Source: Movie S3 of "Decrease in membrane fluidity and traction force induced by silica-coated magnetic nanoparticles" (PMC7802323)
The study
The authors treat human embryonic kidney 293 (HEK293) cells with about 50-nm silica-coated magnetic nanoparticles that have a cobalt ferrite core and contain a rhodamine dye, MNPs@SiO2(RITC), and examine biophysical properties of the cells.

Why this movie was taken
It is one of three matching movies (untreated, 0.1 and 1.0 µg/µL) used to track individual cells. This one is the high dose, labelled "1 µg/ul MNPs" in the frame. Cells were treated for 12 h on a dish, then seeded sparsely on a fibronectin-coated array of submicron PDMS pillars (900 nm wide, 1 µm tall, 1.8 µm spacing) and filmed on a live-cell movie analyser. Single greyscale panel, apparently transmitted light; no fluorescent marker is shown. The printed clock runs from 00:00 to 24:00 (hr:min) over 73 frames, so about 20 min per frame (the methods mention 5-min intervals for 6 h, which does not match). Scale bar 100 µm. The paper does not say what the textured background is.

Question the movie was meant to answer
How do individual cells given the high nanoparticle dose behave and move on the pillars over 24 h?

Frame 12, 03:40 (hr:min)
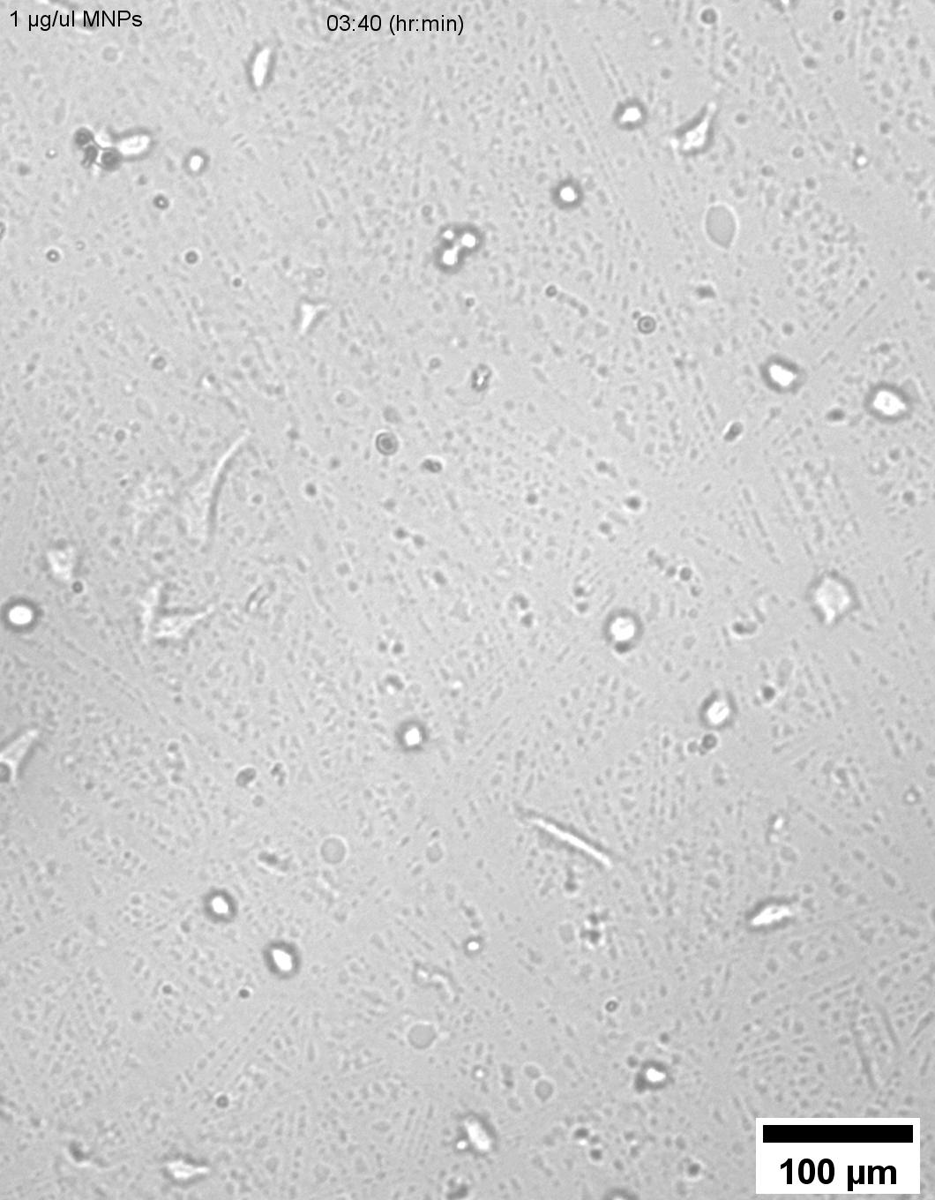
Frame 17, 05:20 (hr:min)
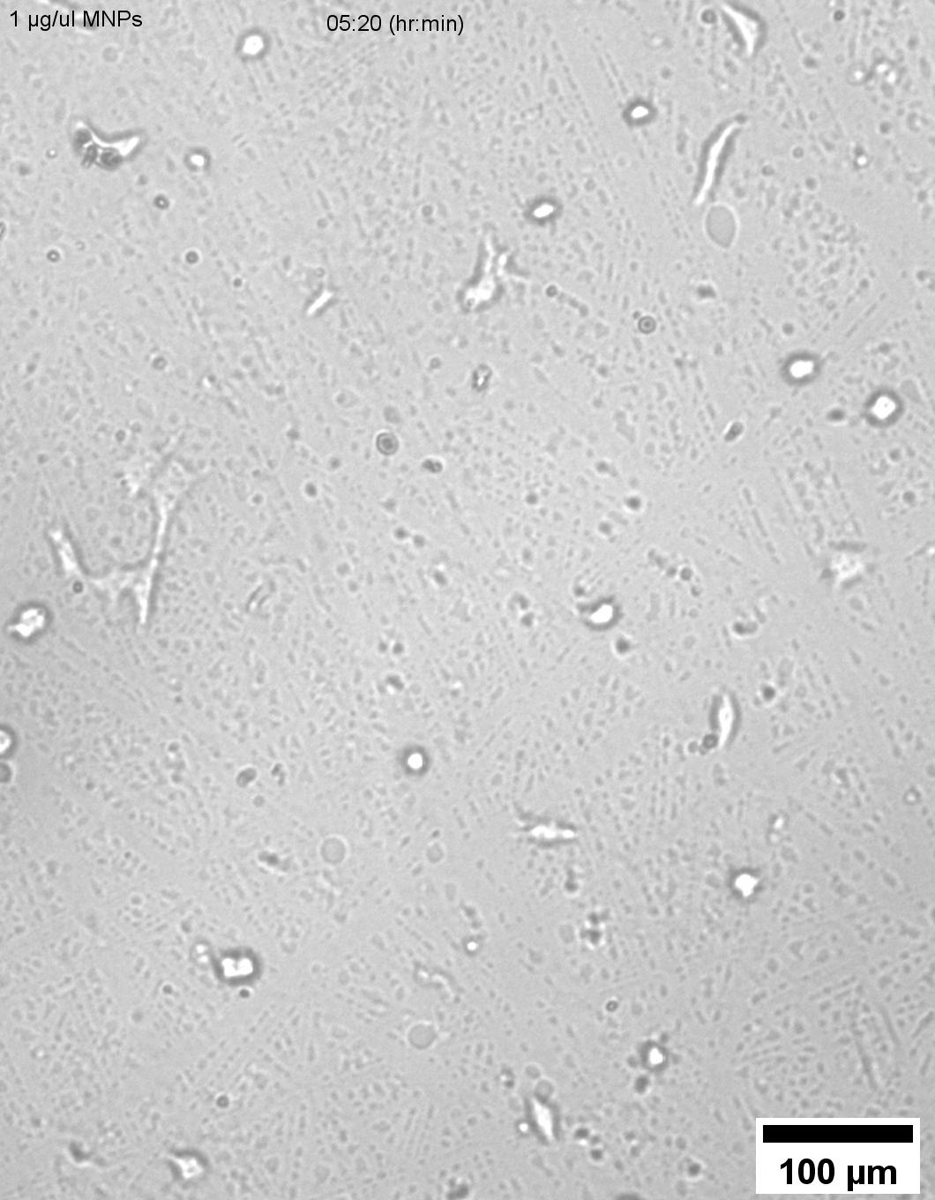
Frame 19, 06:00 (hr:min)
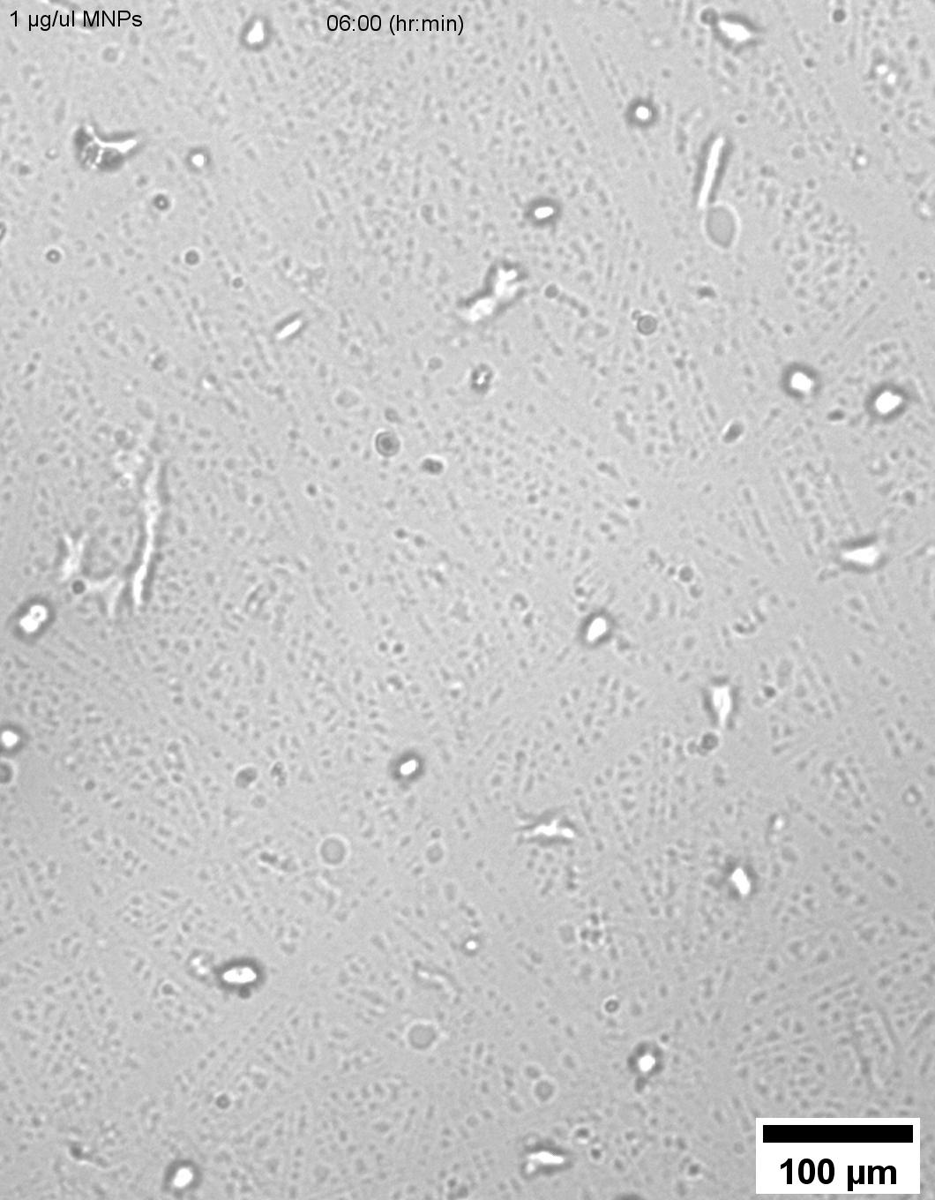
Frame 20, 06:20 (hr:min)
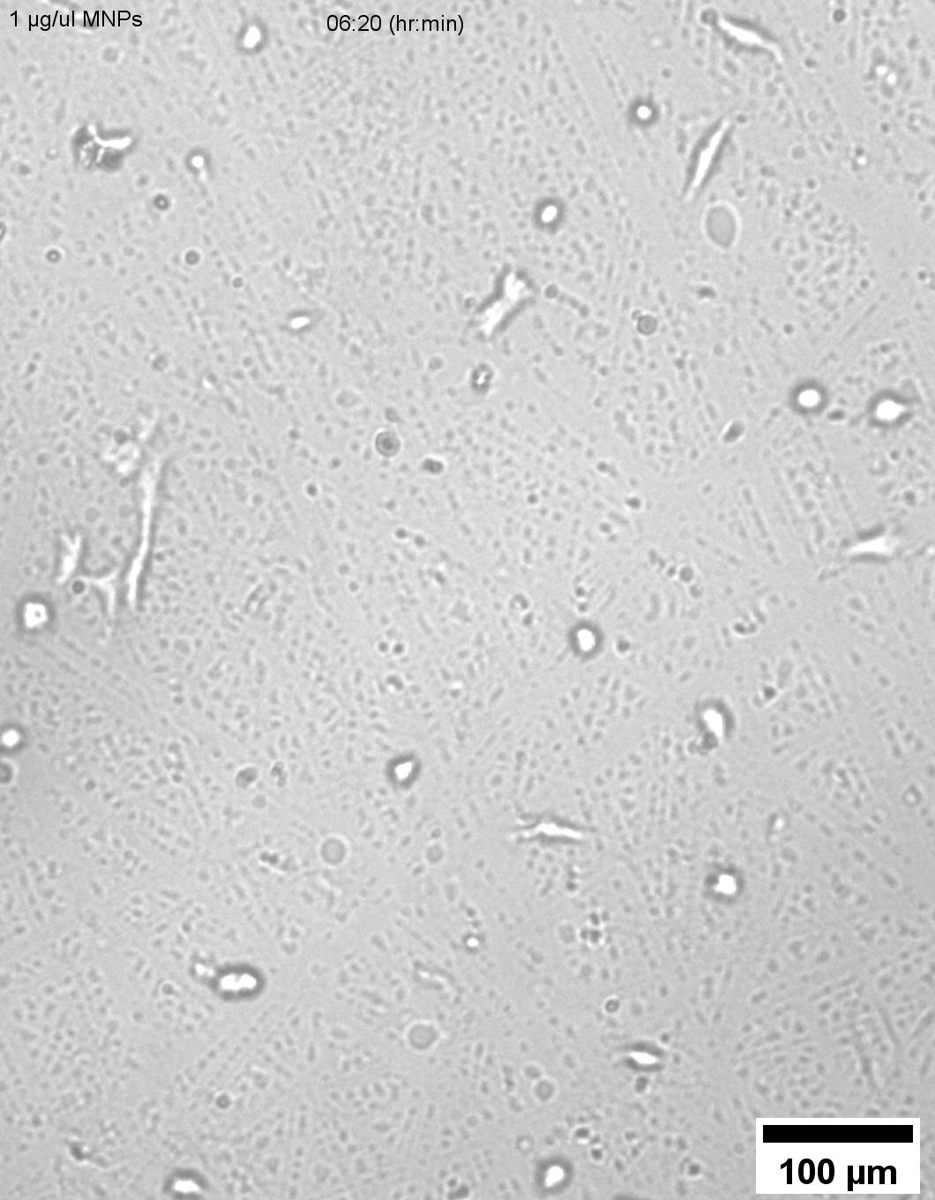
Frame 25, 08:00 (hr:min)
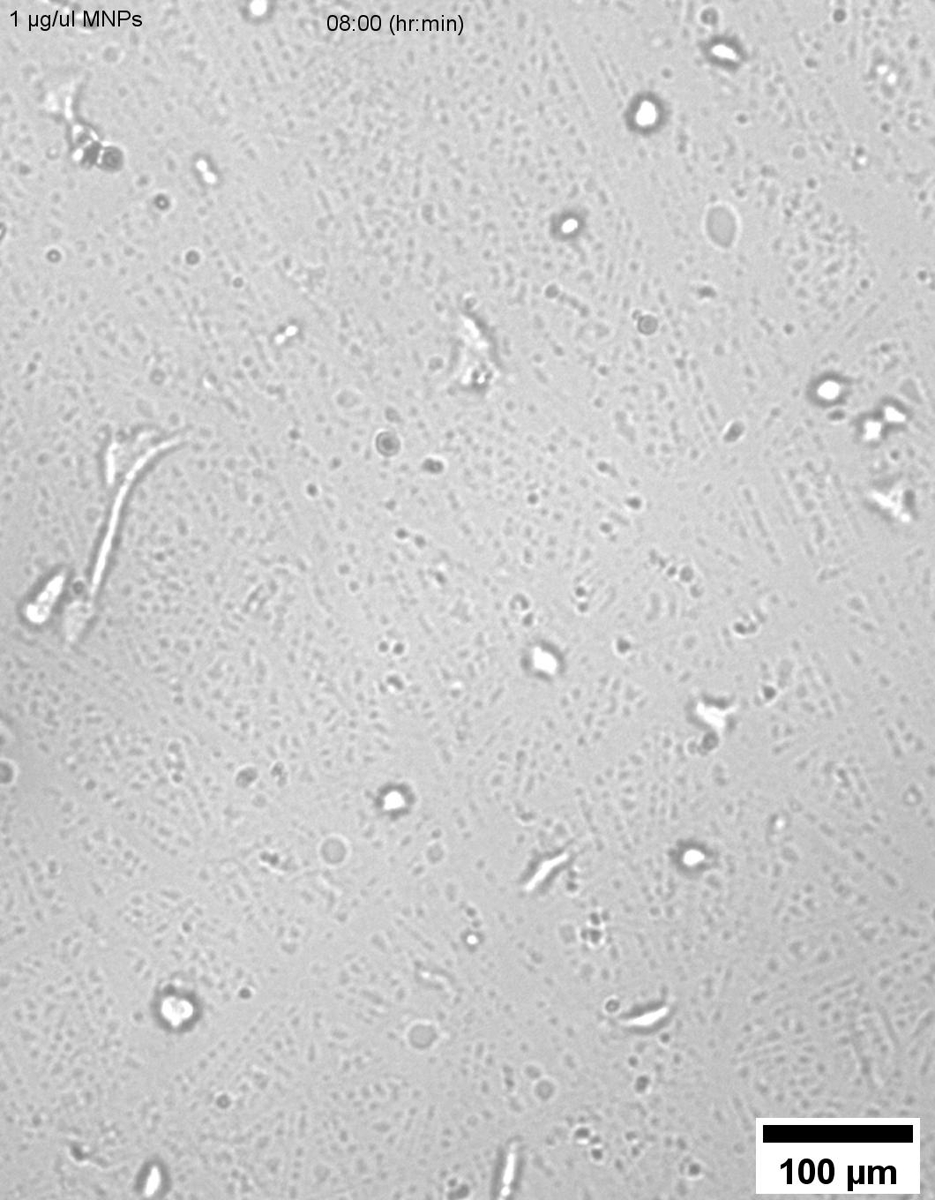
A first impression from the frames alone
Bodies much smaller than their neighbours persist for hours, change shape and shift position: possible motile cell fragments. Seen: both bodies are evident by about 02:40, are clearly smaller than ordinary cells, and alternate between dots and short spindles or wedges. They shift slowly while nearby debris stays fixed. The second one moves noticeably between about 20:20 and 24:00. The first appears near a cell that had been stretched against the dark cluster. Known: anucleate cytoplasts can stay polarised and crawl for hours. Inference: strong pulling between pillar adhesions could pinch off living fragments. Small or poorly spread whole cells, or debris dragged by thin processes, would look similar. The notes treat small bodies mostly as static debris.

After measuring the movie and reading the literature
Two undersized bodies land, spread and move
Two bodies smaller than nearly all neighbouring cells really do change shape and shift for most of a day, but one arrived from the culture medium rather than being torn off a cell, the other's origin was not filmed, and nothing in the movie shows whether they have a nucleus.

Human kidney cells loaded with nanoparticles were seeded on fibronectin-coated pillars and filmed every 20 minutes. The first reader saw two bodies much smaller than their neighbours change shape and position, and proposed living fragments pinched off by pulling between pillars. What cannot be tested comes first: there is no nuclear, membrane or viability dye, so "fragment" cannot be separated from "small cell".

The behaviour is real in 2 of 2 bodies. Body A strayed up to 48 µm and body B 82 µm from where they appeared, while 4 of 4 adjacent debris spots moved at most 0.67 µm and drift never exceeded 0.4 px per frame. Both cycle between dots and spindles or wedges. They are small: only 0.1% of 775 other bright-object masks fall below A's median. Their ring diameters, however, overlap the smallest landing cells. A does not last to the end; it meets the cell at the dark cluster and is lost after frame 67.

The proposed origin fails for B. It is one of eight isolated round bodies that appear from nothing in frames 3-8 and stay, the other seven being cell-sized. Nothing mobile larger than 100 µm² lay within about 100 µm one frame earlier, and B spreads afterwards as landing cells do. A is less certain. It appears one frame later, equally round, with no neck or bulge in the four frames before, yet 8 µm from a cell edge, a closeness that only 5.6% of empty field shares. Settling is favoured for A, about 70%; detachment in the unfilmed gap is about 30%.

Movement is not all clearly active. In frames 9-55 A and B move independently (41 steps, no positive correlation) and reshape, which favours crawling. In frames 56-66 A, B and a third faint body all go left, and a fifth debris spot had been displaced earlier near passing cells. Whole cells show no leftward shift, so stage movement is excluded, but flow acting on loosely held bodies is not. B's late move as a round body may be passive.

Neither other movie (0 of 2) holds a comparable crawler, though both hold small inert arrivals; with one field each, nothing follows about dose. The source paper uses the films only for distance and speed and its supplement text does not mention such bodies. Motile anucleate bodies of this size are described as blebbisomes. A DNA dye and faster early imaging would decide. The finding is sound as seen, with an ordinary most likely cause.

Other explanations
1) A pinched off the stretched cell pair. FOR: the 8.1 µm, 5.6% proximity and the pair stretched at frame 8. AGAINST: 0 of 4 preceding frames show a neck, bulge or tether at that place; B shows small bodies were landing at that time. Parent area is uninformative because masks merge. About 30% for A, under 3% for B.
2) Small nucleated cell versus anucleate body. Masks well below other cells favour a fragment; overlapping rings favour a small cell. About 50:50; cannot be told.
3) Passive carriage by flow or loose attachment. FOR: the shared leftward move of A, B and a third body in 56-66, B round throughout, one debris spot displaced. AGAINST: whole cells do not drift left, 4 of 4 adjacent debris fixed, B is flattened and re-shaped earlier, A-B uncorrelated in 9-55. About 45% for B's late move, about 10% for the early motion. So crawling is better supported before frame 55 than after.
4) Stage drift or display artefact: excluded by; a brightness or focus change at frames 18-20 does not coincide with the main moves.

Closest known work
Nearest opened: PMC11906356 (passages), blebbisomes: about 10 µm, up to 20 µm, no definable nucleus, motile independently of cells, left behind by one retraction event. Same: size range, independent movement. Differs: organelle stains, filmed release, marked blebbing; here no release, blebbing or stain. Left as new: at most the setting (nanoparticle-loaded HEK293 on pillars), in 2 bodies.
PMC7500557 (passages opened): cytoplasts reseeded on fibronectin; cites 1D/2D migration without a nucleus. Differs: deliberate enucleation, mechanics.
PMC12341899 (passages opened): enucleated Amoeba proteus migrate. Differs: amoeba.
PMC5206284 (abstract only): model of lamellipodial fragments switching between still and moving.
PMC13419584 (abstract only): motile neutrophil cytoplasts in vivo.
No report in nanoparticle-treated HEK293 or on micropillars was found; the search covers titles and abstracts only.

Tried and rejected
Parent search: none for B; none shown for A, though A is close to a cell. Parent-area loss at frames 8-10: uninformative, masks merge. Settling halo: one weak frame for B, none for A, and none at the site for the three control landings, so absence says nothing. Flow test: came out partly against active crawling for frames 56-66. De novo landing counter: 8 in this movie, 1 and 1 non-persisting detections in the other two; it finds isolated round bodies of 200-1300 µm² only and used one fixed threshold, so it is not a dose comparison. First registration run returned nothing and was repeated. The automatic linker mixed edge cells and debris; candidates were judged by eye.

